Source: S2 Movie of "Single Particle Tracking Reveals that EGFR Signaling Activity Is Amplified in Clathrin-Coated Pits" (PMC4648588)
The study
The authors follow single EGFR particles in the plasma membrane of living MCF-7 cells, a human breast cancer line, and ask how the receptor's movement and aggregation relate to its signalling activity.

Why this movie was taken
It shows the tracking step on raw data. Cells express EGFR with an extracellular SNAP-tag, labelled at the surface with the dye Cy3 (grey spots; a spot may be one receptor or several moving together). TIRF microscopy shows only the basal membrane, at 37°C. Left panel: unstimulated cell ("no EGF"). Right panel: cell after 10 min with 16 nM EGF. Coloured lines are computed tracks (u-track software) laid over the images; the meaning of the individual colours is not stated. Per the methods, recordings run at 15 frames per second per channel for about 10 s, which fits the 150 frames here. No clock or scale bar is shown.

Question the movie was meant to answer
How do individual receptor particles move in the basal membrane, and does this differ between the two conditions?

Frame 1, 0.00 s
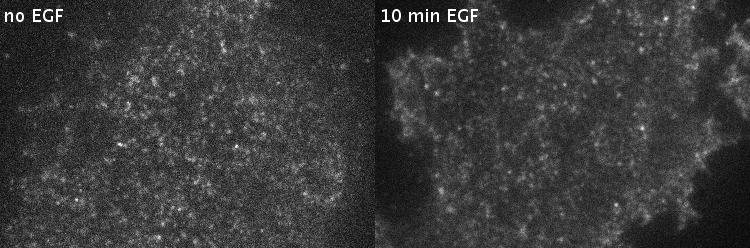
EGFR is a single-pass receptor tyrosine kinase that normally diffuses in the plasma membrane, where its motion is shaped by lipids, the actin cortex underneath and binding partners. In work on many cells, EGF binding opens the extracellular domain and favours dimers, whose kinases phosphorylate each other's tails. Those tails recruit adaptors such as Grb2, and receptors can gather into larger clusters and clathrin-coated pits (PMC6481046). Each of these steps could slow or confine a receptor, so tracking is a way of asking whether signalling changes mobility.

In both MCF-7 cells, Cy3-labelled EGFR is spread across the basal membrane as many separate spots over a diffuse background, probably from receptors that are unresolved or moving too fast to form a sharp spot. The unstimulated cell already has spots of unequal brightness, and in the close-up one compact bright particle lies among dimmer, broader ones, so several receptors may travel together even without EGF. The stimulated cell, whose lobed margins also carry receptor, still holds plenty at its surface after 10 minutes at 16 nM. How many of these hold EGF is not shown; in other work only a subset of surface EGFR seems able to bind it, even at high doses (PMC10170156). Signalling is nevertheless likely here: in the paper's companion recording of the same two cells, a PTB reporter, which binds phosphotyrosine, gathers into bright patches only in the stimulated one. Brightness cannot be compared safely between the cells, because labelling and display scaling may differ. No tracks are drawn yet, and a single frame cannot show mobility.

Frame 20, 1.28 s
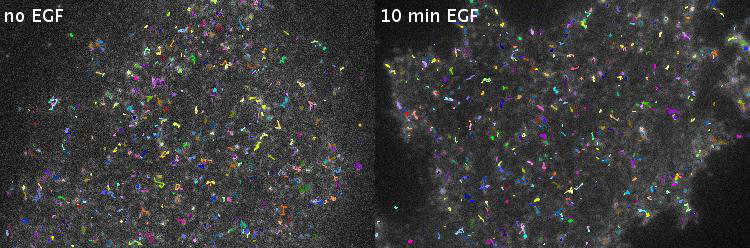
EGFR particles in both cells are wandering in the membrane over very short distances, as expected for receptors diffusing in a crowded, actin-lined bilayer rather than being carried in one direction. Within about a second, most tracks become short bends or small tangles pointing every way, with no shared drift.

The motion is mixed within each cell. In the unstimulated cell, some particles trace compact knots and others reach farther in bent paths, while the compact bright particle noted earlier barely leaves its place. EGFR can therefore be nearly immobile without added EGF, perhaps held by cortical actin, a membrane domain, a pre-formed cluster or a coated pit; the track alone cannot tell which. A bright particle in the stimulated cell also stays put.

By eye, the two cells do not clearly differ yet. Drawn tracks accumulate and many stop growing, so their rising number does not mean more receptors, and short tracks may reflect lost detections as well as slow movement.

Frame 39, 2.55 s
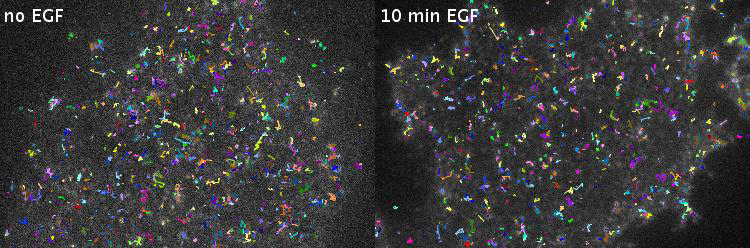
EGFR in the unstimulated cell is sampling the membrane in at least two ways. Some particles keep moving within a small patch: several dense tangles gain steps yet hardly widen over the whole interval, suggesting confinement, perhaps by actin-based fences or a membrane domain. Others cover more ground, with one track in the close-up gaining long arms between about 1.9 and 2.2 s and then barely extending. That could be a receptor briefly diffusing freely before being trapped or lost from detection, or a wrong link between neighbouring particles in this crowded, noisy membrane.

The stimulated cell shows the same mixture, with many short tracks and a few longer ones. Its outline stays put, so whole-cell movement is not producing these paths. Long excursions may be somewhat more evident without EGF, which would fit slowing by receptor clustering or adaptor binding, but the accumulated tracks of two cells cannot establish that.

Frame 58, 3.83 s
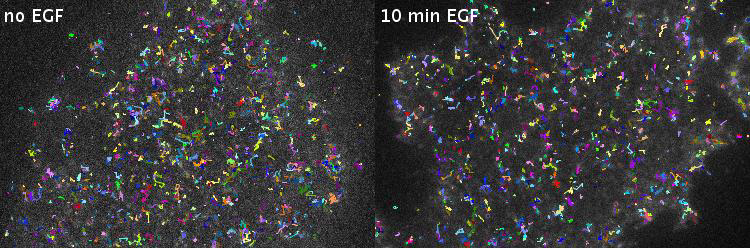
EGFR in the unstimulated cell includes both locally wandering particles and ones that sample the membrane more widely. In the close-up, one particle fills in a small patch for about a second and only begins to extend out of it at about 3.7 s, while another, nearby, moves away from a dense tangle and then bends back, as a randomly diffusing receptor would. The long-armed track discussed earlier gains nothing, which makes loss of detection (bleaching, blinking or fast movement) more likely than trapping, since a held receptor should still add small jitter.

The compact bright particle noted at the start still holds its place. A second compact spot appears elsewhere in the close-up at about 3.1 s, weakly and intermittently. It lights up on the spot with no visible approach, which fits a blinking dye or label coming close to the glass better than a receptor diffusing in.

New tracks also start on or beside several older tangles. Different receptors may be visiting the same membrane domain or actin-bounded compartment, or one particle may have been lost and picked up again; crowding alone would also produce some overlap.

In the stimulated cell, most new tracks are short, but a few spread farther, so EGF has not immobilised all surface EGFR after 10 minutes. Ligand-free, dimeric and clustered receptors probably coexist there, though these tracks cannot identify them.

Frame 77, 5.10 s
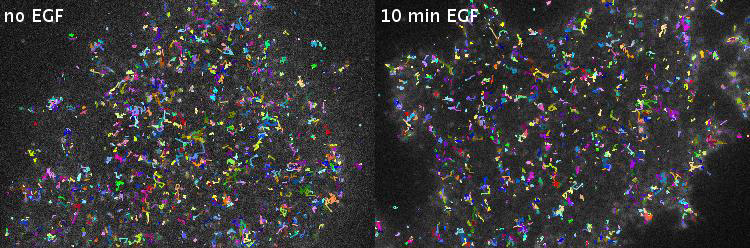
Some EGFR in the unstimulated cell now appears to change how it moves within a single track. In the centre of the close-up, the particle that had filled a compact tangle moves out of it from about 3.8 s, and by about 4.3 s it has curved back to form an open loop about 1 µm across. This would fit a receptor crossing an actin fence, or leaving a transient partner, and then diffusing freely; a chance swing of ordinary diffusion could look the same. A wrong link is less likely but not excluded, because a spot can be seen along much of this arc in the companion recording without drawn tracks.

Lower down, another track gains a long arm between about 4.4 and 4.7 s, while an older dense tangle nearby barely widens, so mobile and confined receptors still lie close together.

The compact bright particle present since the start dims at about 5.0 s to roughly two thirds of its brightness without moving. A sudden partial loss fits bleaching of one of several dyes, so this particle probably contains more than one receptor.

In the stimulated cell, new tracks remain mostly short, including along the receptor-rich margins. That is compatible with EGF-induced slowing, but the difference is still not measurable by eye.

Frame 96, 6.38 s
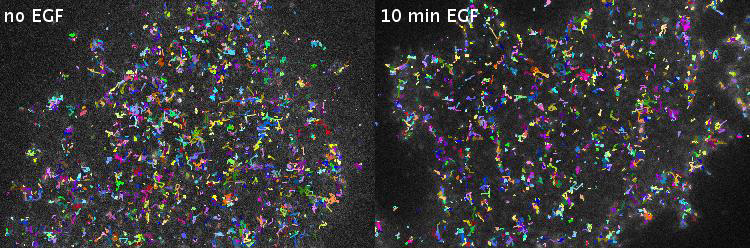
EGFR in the unstimulated cell still combines tight confinement with short bursts of wider exploration. In the close-up, a receptor particle tracked since about 4.8 s keeps filling a compact patch less than 1 µm wide, while another nearby spreads sideways by about 6 s. From about 6.0 s, a third reaches across a crowded group of older tracks, either by fast diffusion or through a wrong link between neighbours.

Two compact bright particles hold their positions. The original one stays at its reduced brightness. The second, which lit up partway through the recording, flickers until about 5.6 s and then becomes steadily bright without shifting. Its on-off behaviour suggests dye blinking or label moving closer to the glass; label stuck to the glass is also possible. No obvious track covers the second particle, so the overlay may under-represent immobile EGFR. The open loop described earlier gains no jitter, so its receptor was probably lost from detection.

In the stimulated cell, one particle has been building a dense tangle since about 5 s, and the drawn area roughly doubles by 6.4 s, reaching about 1 µm across. EGFR there is therefore locally mobile, perhaps within a membrane domain, although similar tangles form without EGF.

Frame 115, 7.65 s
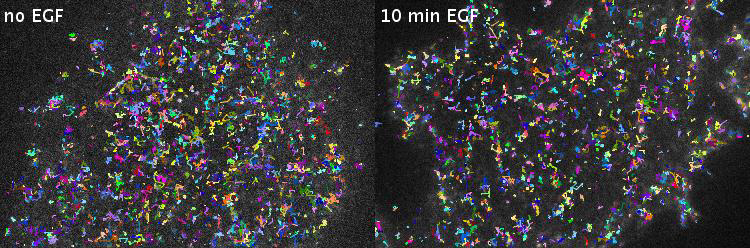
EGFR in the unstimulated cell is still exploring the membrane in uneven steps, as expected for random diffusion interrupted by local barriers or partners. In the centre of the close-up, one particle extends its track by about 6.6 s, stays nearly local, then gains another leg by about 7.45 s. This could be escape from an actin-bounded compartment, though a chance run of diffusive steps would look similar. Another particle spreads from about 7.0 s across an older dense patch, so a place where one receptor lingered does not obviously hold the next; the patch is probably not a fixed trap for every EGFR.

The two compact bright particles now part ways. The one present since the start dims again at about 6.7 s and is gone by about 7.2 s, never having travelled visibly. Its loss in two or more steps fits a cluster of several labelled receptors bleaching dye by dye, though internalisation would also remove it. The later one stays bright and in place.

In the stimulated cell, the prominent dense tangle barely widens while short tracks continue to appear elsewhere. Its receptor may be confined, or no longer tracked.

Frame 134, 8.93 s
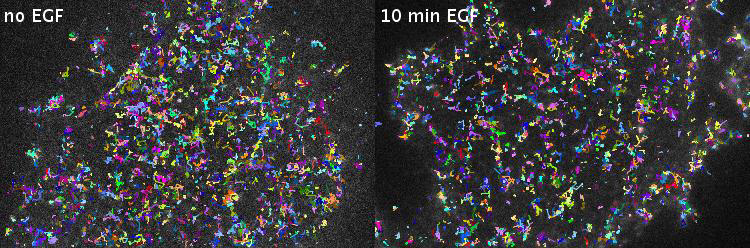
EGFR in the unstimulated cell is still exploring its membrane in patches, with occasional wider runs. Toward the right of the close-up, a receptor particle spreads its track into a broad, branched tangle by about 8.05 s, then mostly stays within that area. It may be roaming a larger compartment bounded by the actin cortex, although less than a second of random diffusion, or loss of the particle, could leave the same shape. Lower down, another track lengthens largely one way until about 8.5 s and then nearly stops growing. One such run does not show active transport, since chance diffusion or a wrong link is enough.

The remaining compact bright particle stays fixed, apart from a brief dip in brightness at about 8.5 s. Its position varies by only about 15 nm, less than the 25 to 45 nm of the earlier bright particle. A firmly held receptor cluster is possible, but such stillness would also fit label stuck to the glass.

In the stimulated cell, new tracks remain mostly compact both inside the cell and along its margins, including one dense tangle near the lower margin. EGFR there still moves locally, and neither cell shows a new collective change in receptor motion.

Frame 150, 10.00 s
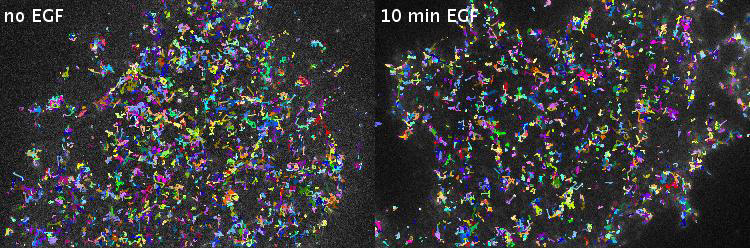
EGFR in the unstimulated cell ends the recording as it began, with receptor particles wandering locally and occasionally ranging farther. Toward the right of the close-up, a new track curls into a small, nearly closed loop by about 9.46 s and then hardly grows. Its receptor probably diffused briefly before being confined or, since little jitter follows, lost from detection. The bright particle still fixed in the close-up has been visible only since about 3.1 s, but a dimmer one just beyond the close-up has kept its site for the full ten seconds. At least one EGFR particle can therefore stay nearly fixed without EGF, probably bound to the cortex or held in a cluster or coated pit.

In the stimulated field, new tracks again stay mostly compact, but a longer, fairly straight one forms between about 9.5 and 9.7 s in the separate membrane area at the field edge, so some surface EGFR there remains mobile. Several other particles in this field have held their sites throughout.

Both cells thus hold a mixture of slow and faster particles. EGF may shift the balance toward slow ones, as expected if activated receptors cluster and bind adaptors, but establishing that needs step lengths measured over many cells, and these tracks do not report phosphorylation.

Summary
EGFR diffuses in the plasma membrane, where cortical actin, lipids, other receptors and signalling partners can slow or confine it. In other work, EGF promotes receptor dimers, phosphorylation, adaptor binding and clustering, all of which could reduce mobility. At 0.00 s, both MCF-7 cells carry many separate EGFR particles of unequal brightness on the basal membrane. By 1.28 s, particles are wandering in all directions over short distances, without shared drift. From 2.55 s, compact tangles lie beside longer paths in both cells. In the unstimulated cell, one particle leaves a tangle at about 3.8 s and curves into a loop by 4.3 s, and others make wider excursions near 6 and 7 s. One compact bright particle there stays put until it fades stepwise between about 5.0 and 7.2 s; a second lights up at another fixed site at about 3.1 s and remains to the end. In the stimulated field, new tracks are mostly compact, with a dense tangle growing from about 5 s and a longer path near 9.6 s at the field edge. Both receptor populations remain mixed to the end, with no collective change.

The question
The movie answers the question partly. It shows that individual EGFR particles move unevenly and without a common direction: some stay within small patches, while others range farther, in both conditions. The frames at 2.55 and 5.10 s show this best, before tracks overlap heavily. By eye the difference between the cells is slight. In the paper's companion recording of the same two cells without drawn tracks, receptors spread faster without EGF (about 0.07 against 0.03 µm²/s; 1.2 to 2.1 times faster, depending on how spots are detected and linked). A second pair of cells differs in the same direction but is slower overall (about 0.02 against 0.01 µm²/s), so cell-to-cell variation is as large as the difference and EGF cannot be named as the cause. Other work is mixed: EGF slowed EGFR transiently in CHO cells (PMC6650801), yet hardly changed the mobile fraction of all surface receptors elsewhere (PMC10170156). The 7.65 and 10.00 s frames accumulate old tracks, so they do not show current mobility. There is one cell per condition, no scale bar or signalling readout in this movie, and no same-cell comparison before and after EGF.

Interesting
First, fixed bright particles exist without added EGF, and they differ. The original one loses its brightness in two or more steps, which fits a cluster of several labelled receptors. The later one appears in place, blinks and then sits still to within about 15 nm, so it could be label on the glass. I am confident both are stationary, but unsure why. Two-colour TIRF with clathrin, step-bleaching to count receptors and cell-free controls would test this.

Second, one particle in the unstimulated cell leaves a compact area at about 3.8 s. This could be escape across an actin fence; confidence is low, because chance diffusion could look the same and mislinking is not excluded. Sparser labelling, faster imaging and mild actin disruption would help.

Third, tracks pile up in some places and leave gaps that persist to 10.00 s, notably in the stimulated cell. There, dense track regions tend to coincide with patches of the phosphotyrosine-binding PTB reporter in the companion recording, and the brightest fixed particle sits on a strong PTB spot. Receptors may be signalling from shared membrane domains, but closer membrane contact would brighten both signals; confidence is low. Compare the track map with a membrane dye and labelled actin.

